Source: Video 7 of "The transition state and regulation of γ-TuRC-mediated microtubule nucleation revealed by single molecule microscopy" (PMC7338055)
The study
The authors purify the γ-tubulin ring complex (γ-TuRC) from Xenopus laevis egg extract, fix it to coated glass, add purified tubulin, and film microtubule formation by TIRF microscopy. They also test how other proteins affect this. There are no cells in the assay.

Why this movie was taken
It tests XMAP215, a microtubule-associated protein, on surface-attached γ-TuRC at two low tubulin concentrations. Four panels: left, 3.5 µM tubulin; right, 7 µM tubulin; top, γ-TuRC without XMAP215; bottom, γ-TuRC plus 20 nM XMAP215-GFP. Grey shows fluorescent tubulin (bovine brain tubulin, 5% Cy5-labelled according to the methods); the GFP and γ-TuRC do not appear to be shown as separate colours. The printed clock counts seconds from the start of the reaction (warming to 33.5°C on the microscope) and runs from 120 to 298 s, apparently about 2 s per frame. Scale bar 10 µm.

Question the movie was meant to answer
Does adding XMAP215 affect the number of microtubules formed in the field over time, and does this depend on tubulin concentration?

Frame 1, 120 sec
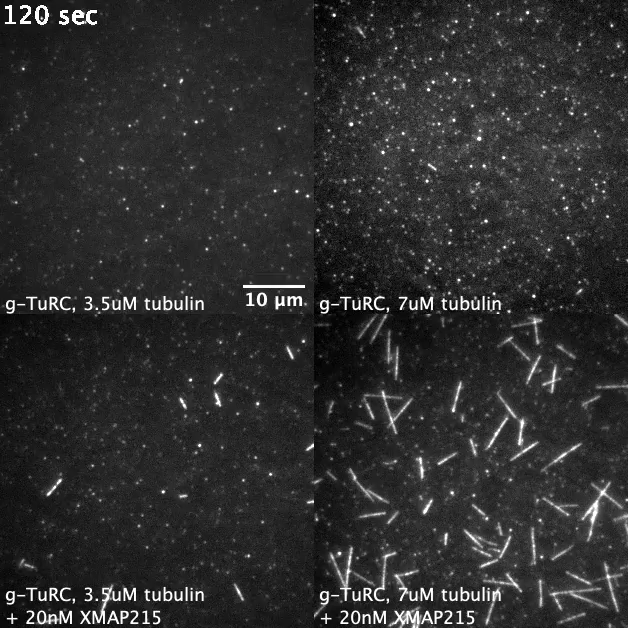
Each γ-TuRC fixed to this glass is a ring of γ-tubulins that can template a new microtubule. αβ-tubulin dimers dock on the ring and must bond side by side before the lattice is stable enough to elongate. In other work this early assembly is the slow, concentration-sensitive step, and the ring caps the minus end while the plus end grows. XMAP215 binds tubulin through its TOG domains, speeds plus-end growth as a polymerase, and can also bind γ-tubulin. The experiment asks whether it helps γ-TuRC past this barrier when tubulin is scarce.

Two minutes into the reaction, the conditions have already diverged. γ-TuRC alone has produced no clear microtubules at 3.5 µM tubulin and only a few short ones at 7 µM. With XMAP215, roughly ten short microtubules have formed at 3.5 µM, and many dozens at 7 µM, commonly about 3–7 µm long. XMAP215 and tubulin supply therefore appear to reinforce each other. Faster elongation could contribute by making new microtubules detectable sooner, so this frame alone cannot separate nucleation from growth. The dots in every panel are probably surface-bound tubulin or small aggregates, and cannot be counted as nucleation events.

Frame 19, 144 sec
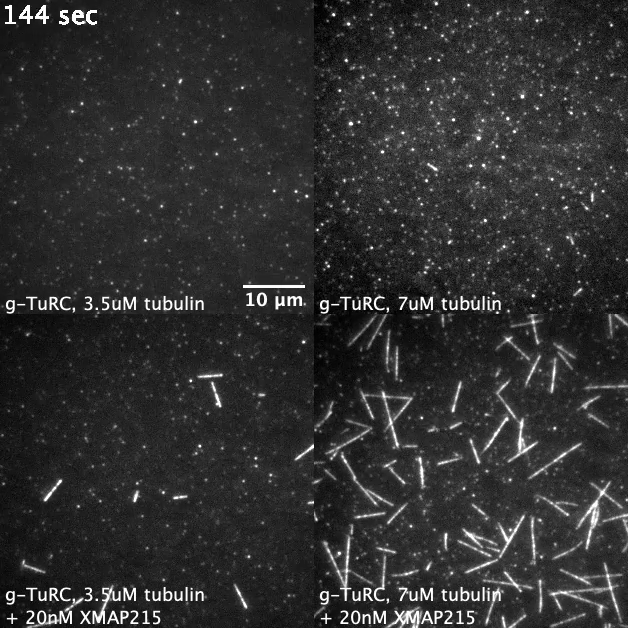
Growth by polymerisation at one end now accounts for much of the change with XMAP215. At 7 µM tubulin, one well-isolated microtubule keeps one end fixed while the other advances roughly 2–2.5 µm in 24 s. This fits a minus end held by γ-TuRC and a plus end fed by XMAP215, although end identity is not labelled. Some neighbours barely lengthen. A few short microtubules join the field, but most were already there at 120 s, so many nucleation events came earlier.

At 3.5 µM with XMAP215, survivors lengthen by about 1–2 µm and a few short microtubules appear. Two others vanish, leaving the total little changed; they probably depolymerised or left the TIRF layer. One microtubule swings around, suggesting a flexible tether.

Without XMAP215, only a couple of short microtubules appear at 7 µM and the persisting one hardly extends; 3.5 µM remains without clear microtubules. XMAP215 therefore speeds growth here, so the counts still mix nucleation with detectability.

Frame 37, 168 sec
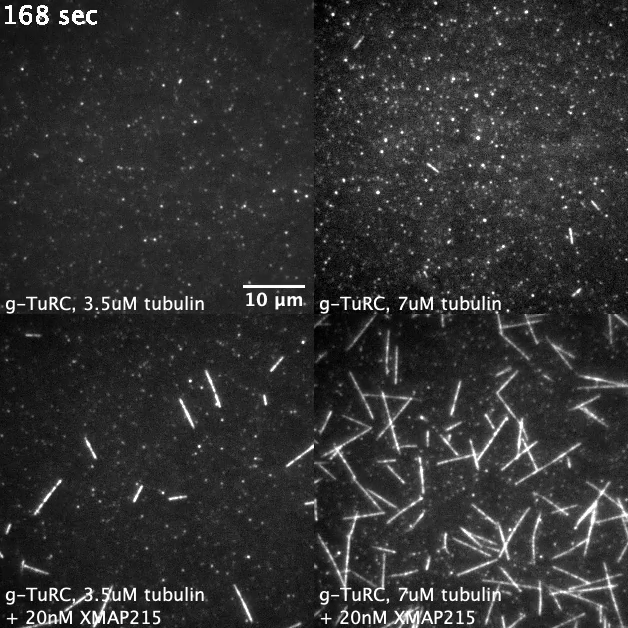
At 3.5 µM tubulin with XMAP215, γ-TuRC is still producing microtubules, so scarce tubulin slows nucleation without stopping it. One microtubule appears as a short stub around 152 s and reaches 3–4 µm by 168 s, as expected for recent nucleation followed by elongation. Others join, taking the count from about 13 to 19, including those cut by the field edge. Another appears already about 3 µm long within 2 s, where one had vanished soon after 120 s; that is too fast for growth, so it probably swung back or settled into the TIRF layer. A microtubule of about 4 µm is lost differently: between 158 and 164 s one end retreats while the other stays put, as expected for catastrophe and depolymerisation.

Two well-isolated survivors here gain about 2–2.5 µm, similar to the fastest measurable growth at 7 µM. In this small sample, elongation speed alone therefore seems unlikely to explain the far larger number at 7 µM, pointing to tubulin-dependent nucleation. There, two neighbouring microtubules of about 5.5 µm shrink away from one end at about 1 µm/s between 150 and 160 s, so a few short newcomers are offset and net gain is small.

Without XMAP215, 7 µM gains about one short microtubule and existing ones extend slightly; 3.5 µM remains without clear microtubules.

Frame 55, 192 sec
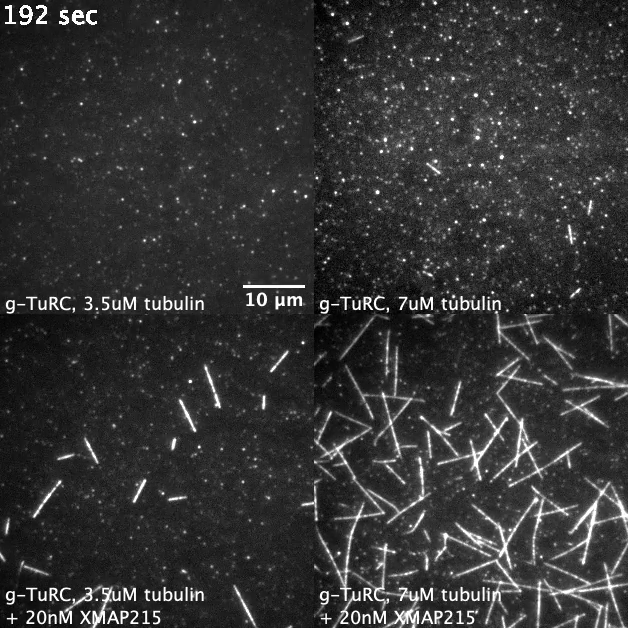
Microtubules with XMAP215 are now visibly unstable as well as growing. At 3.5 µM tubulin, three are lost by shrinking. The clearest, which had been growing into the field, retreats more than 5 µm from that same end between about 174 and 184 s, slowly enough to follow; a second shortens before vanishing. This fits plus-end catastrophe and depolymerisation rather than release from γ-TuRC. One new short stub fits fresh nucleation and a second microtubule arrives within about 4 s, so the count slips only slightly, from about 19 to 17–18.

Most measurable survivors at 3.5 µM gain only about 0.5–1.5 µm. This weakens my earlier suggestion that growth is similar at both concentrations; slower elongation probably contributes to the lower count, although it does not obviously explain so large a gap. At 7 µM with XMAP215, many established microtubules gain about 1–2.5 µm in 24 s, mostly from one end, with few clear newcomers. One microtubule appears at full length at 174 s, so it probably settled or swung into the TIRF layer and was nucleated earlier.

Without XMAP215, the few microtubules at 7 µM persist; two change angle, consistent with flexible end-tethering, and one lengthens by under 1 µm. At 3.5 µM, γ-TuRC alone still produces none clearly.

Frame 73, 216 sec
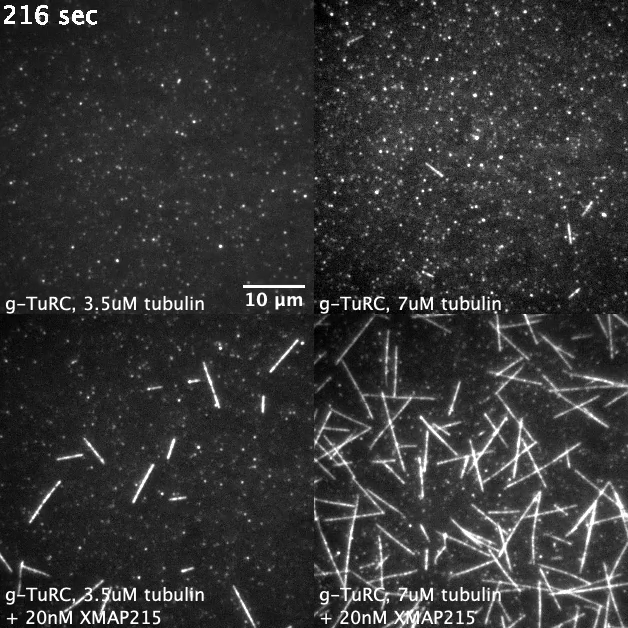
At 3.5 µM tubulin with XMAP215, fresh starts and depolymerisation now roughly balance, so the count stays near 18 even though γ-TuRC remains active. Three short microtubules, each about 2 µm, appear away from older ones, as expected for recent nucleation. Three others are lost. The longest, about 6 µm, shrinks from its growing end at about 1.2 µm/s between 200 and 206 s while its other end stays in place, which is what catastrophe at a plus end should look like. A short one also shortens before vanishing; the third lay too near the field edge to judge. A further microtubule begins to shrink by 216 s. The count at any moment therefore understates cumulative nucleation.

Elongation here is uneven: two microtubules gain about 2.5 µm from one end, several gain 0.5–1.7 µm, and one scarcely changes. The fastest rival those at 7 µM, so my 192 s inference of generally slower growth at 3.5 µM is less secure. Nucleation again looks like the larger contributor to the gap.

At 7 µM with XMAP215, one microtubule of about 8 µm collapses from one end within about 6 s, and such losses partly offset a few short newcomers. Without XMAP215, one microtubule at 7 µM gains about 1 µm and another pivots, but none clearly starts; 3.5 µM remains without clear microtubules.

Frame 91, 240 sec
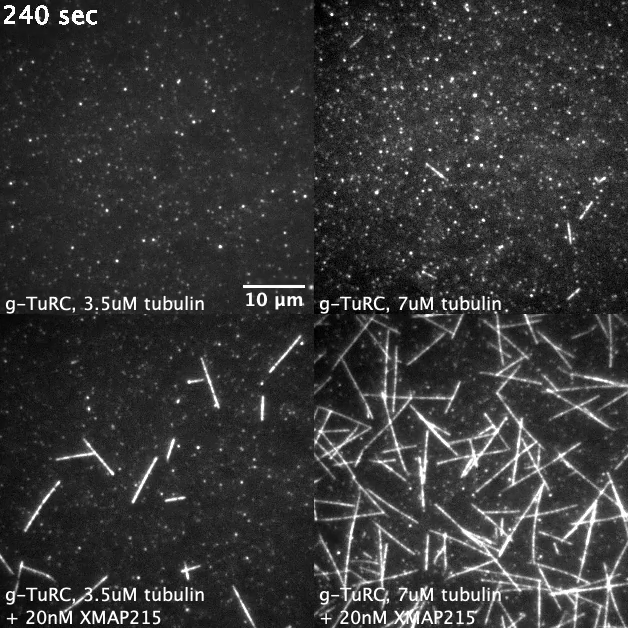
Elongation continues with XMAP215, while γ-TuRC's new starts are roughly cancelled by depolymerisation. At 3.5 µM, one microtubule starts around 228 s and forms a roughly 2.5 µm stub across a short neighbour. Two are lost: one already shrinking at 216 s retreats from one end and is gone by about 224 s, and a faint one shortens and disappears by 230 s. The count therefore stays near 17. Nearly all measurable survivors gain about 0.7–2.2 µm, mostly from one end, and one scarcely changes.

At 7 µM with XMAP215, one microtubule gains about 2.8 µm from a single end, and a few short newcomers appear within the crowd. An approximately 8 µm microtubule appears within 2 s, at 222 s, far too fast for growth, so it probably swung or settled into the TIRF layer from an earlier nucleation. Another of similar length starts shrinking around 236 s and has lost nearly half its length by 240 s.

Without XMAP215, at least one short newcomer appears at 7 µM, and two existing microtubules gain about 0.8 µm. Tubulin therefore supports elongation there, yet starts remain rare, consistent with a nucleation barrier that XMAP215 lowers, though faster growth also aids detection. At 3.5 µM, γ-TuRC alone still shows none clearly.

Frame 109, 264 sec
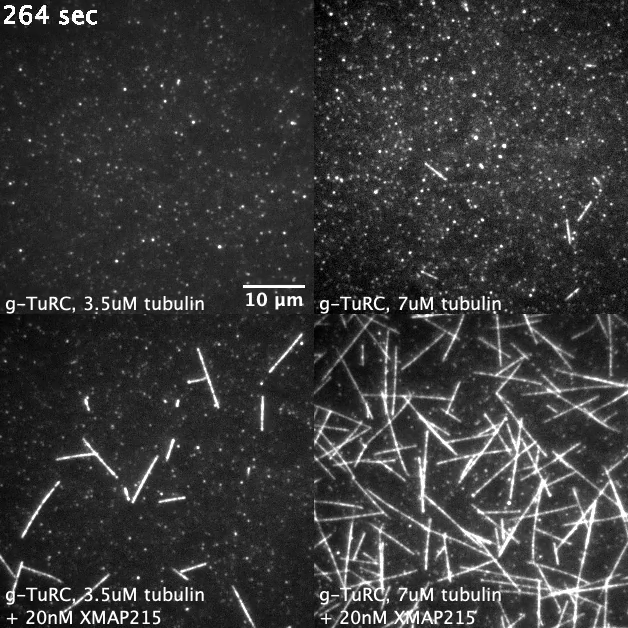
With XMAP215, γ-TuRC is still initiating microtubules at 3.5 µM tubulin, and this time starts exceed losses. A stub of about 2 µm emerges beside an established microtubule, another lengthens at a site previously marked only by dots, and one or two barely resolved stubs may be starting. No established microtubule clearly disappears, so the count rises from about 17 to about 21 and the earlier balance is broken. Two survivors each gain about 1.5 µm from one end, while others gain 1 µm or less. The short microtubule crossing its neighbour swings to a new angle by about 248 s, probably pivoting on its γ-TuRC tether.

At 7 µM with XMAP215, the long microtubule caught shrinking at 240 s is gone by 244 s, while a few short newcomers join and several microtubules elongate by roughly 1.5–2.5 µm. A long one reaching its new angle by 252 s probably swung or settled.

Without XMAP215, 7 µM loses one short microtubule and gains perhaps one stub, while survivors extend by about 1 µm or less. At 3.5 µM, γ-TuRC alone still shows no clear microtubules.

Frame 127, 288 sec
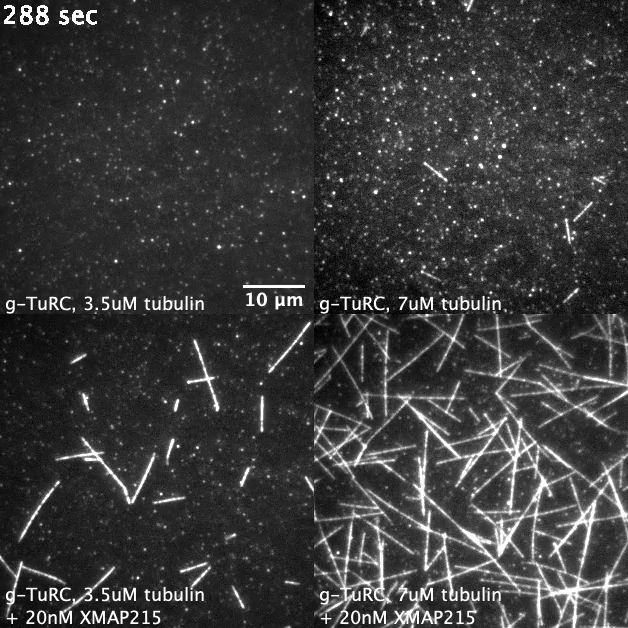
Γ-TuRC with XMAP215 is initiating microtubules at 3.5 µM tubulin faster than they are lost. One about 2.5 µm long appears by 276 s, a stub barely resolved at 264 s reaches about 3 µm, and other short newcomers raise the count to about 26. Several survivors gain 1.5–2.5 µm, mainly from one end. One grows up to a neighbouring stub, and the frames cannot distinguish overlap from annealing.

Depolymerisation continues alongside. At 3.5 µM, a long microtubule starts to shrink at about 285 s from its growing end, with the other end in place, and by 288 s only about 4 µm is left. At 7 µM with XMAP215, one of about 11 µm retreats from one end at about 0.8 µm/s from 268 s and is gone by 282 s, and a neighbour loses about 9 µm over the same seconds. Shrinkage is thus more than ten times faster than growth, and a sharp, receding tip fits catastrophe better than tilting. Elongation and a few starts still keep that field dense.

Without XMAP215, 7 µM survivors extend under 1 µm and starts remain rare; 3.5 µM still shows no clear microtubules. XMAP215 thus raises visible microtubule number at both concentrations, with far more at 7 µM.

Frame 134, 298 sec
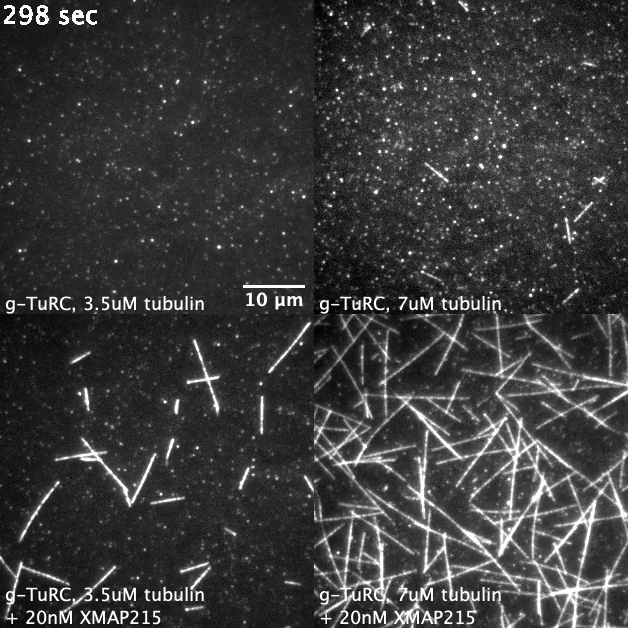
Over these last 10 s, tethered microtubules mostly pivot and turn over, with little net change in number. At 3.5 µM tubulin with XMAP215, two short microtubules swing to new angles. The one already shrinking at 288 s keeps retreating from the same end, from about 4 µm to 2 µm at 290 s and 1 µm at 292 s, and is gone by 294 s, which completes its depolymerisation. A stub of about 2.5 µm lies near the lower edge by 298 s. It is too long to have grown entirely within this interval at the rates seen here, and one had flickered into view at the same place earlier, so it probably swung or settled back into the TIRF layer. Measurable survivors gain under 1 µm, as expected for the short interval.

Without XMAP215 at 7 µM, a microtubule of about 2 µm is present by 292 s, changes angle, and is gone by 298 s, suggesting transient or loose attachment. At 3.5 µM, γ-TuRC alone still shows none clearly.

XMAP215 thus raises γ-TuRC's visible output from none to about 26 at 3.5 µM, and from a handful to a dense field at 7 µM. This fits a lowered nucleation barrier that remains tubulin-dependent, but the movie has no XMAP215-only control.

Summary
Surface-fixed γ-TuRC templates microtubules from soluble tubulin; in other work, starting on the ring is inefficient compared with elongation (PMC7280788). XMAP215 eases this start, judging by the output here, and a well-followed microtubule shows that it also speeds elongation. By 120 s, γ-TuRC alone shows no clear microtubules at 3.5 µM tubulin and a few at 7 µM, whereas XMAP215 gives about 10 and many dozens. Most elongation with XMAP215 occurs from one end, as expected for a γ-TuRC-held minus end and a growing plus end. Microtubules also turn over: at both concentrations, from about 150 s on, several shrink from one end at roughly 1 µm/s while the other end stays put, as expected for catastrophe. At 3.5 µM, starts and these losses keep the count near 17–19 from 168 to 240 s; starts then win, reaching about 26 by 298 s. At 7 µM, newcomers and elongation make a dense field. Some microtubules pivot, or appear at full length within 2 s as they swing into view. Without XMAP215, 7 µM sustains only a handful and 3.5 µM none clearly.

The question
Yes: XMAP215 raises microtubule number at both concentrations, and more tubulin gives many more. The 120 s frame shows this already; 168, 216, 264 and 298 s show it persisting. The authors' γ-TuRC titration movie likewise shows none at 3.5 µM and a handful at 7 µM without XMAP215, and their movie without γ-TuRC shows none at 7 µM, so the single fields here look typical. The answer is clear for visible number, but only partial for nucleation. Slow growth could hide starts without XMAP215, especially at 3.5 µM. At 7 µM this is a weak explanation, because a microtubule there grows about 1 µm/min, enough to reveal many hidden starts by 298 s. A lowered nucleation barrier is therefore likely, perhaps because faster growth rescues nascent microtubules, as proposed for human chTOG (PMC7280788). Crowding and the lack of an XMAP215-only control prevent measuring the effect or proving that it requires γ-TuRC.

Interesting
1. XMAP215 can outweigh halved tubulin in elongation. One microtubule at 3.5 µM with XMAP215 grows from about 2 to 12 µm in 178 s, while one at 7 µM without it grows from about 2 to 5 µm. I am fairly sure of these two, less of the average. Kymographs, and XMAP215 mutants lacking tubulin-binding TOG activity, would test it.

2. With XMAP215, fast growth does not prevent catastrophe. Most losses that can be followed are end-shortening, more than ten times faster than growth, so counts understate cumulative nucleation. I am confident of the shrinkage, but cannot say whether XMAP215 changes its frequency, since too few microtubules form without it. γ-TuRC release is not needed to explain these losses, and was not seen with human γ-TuRC over 20 min (PMC7280788). Microtubules grown from seeds with and without XMAP215 would give catastrophe rates.

3. With XMAP215, many 7 µM starts precede 120 s, whereas 3.5 µM starts continue late. The most competent γ-TuRCs may fire first when tubulin is ample. This is tentative because crowding hides newcomers, and human γ-TuRC showed a constant start probability (PMC7280788). Filming from time zero with sparser γ-TuRC would test it.

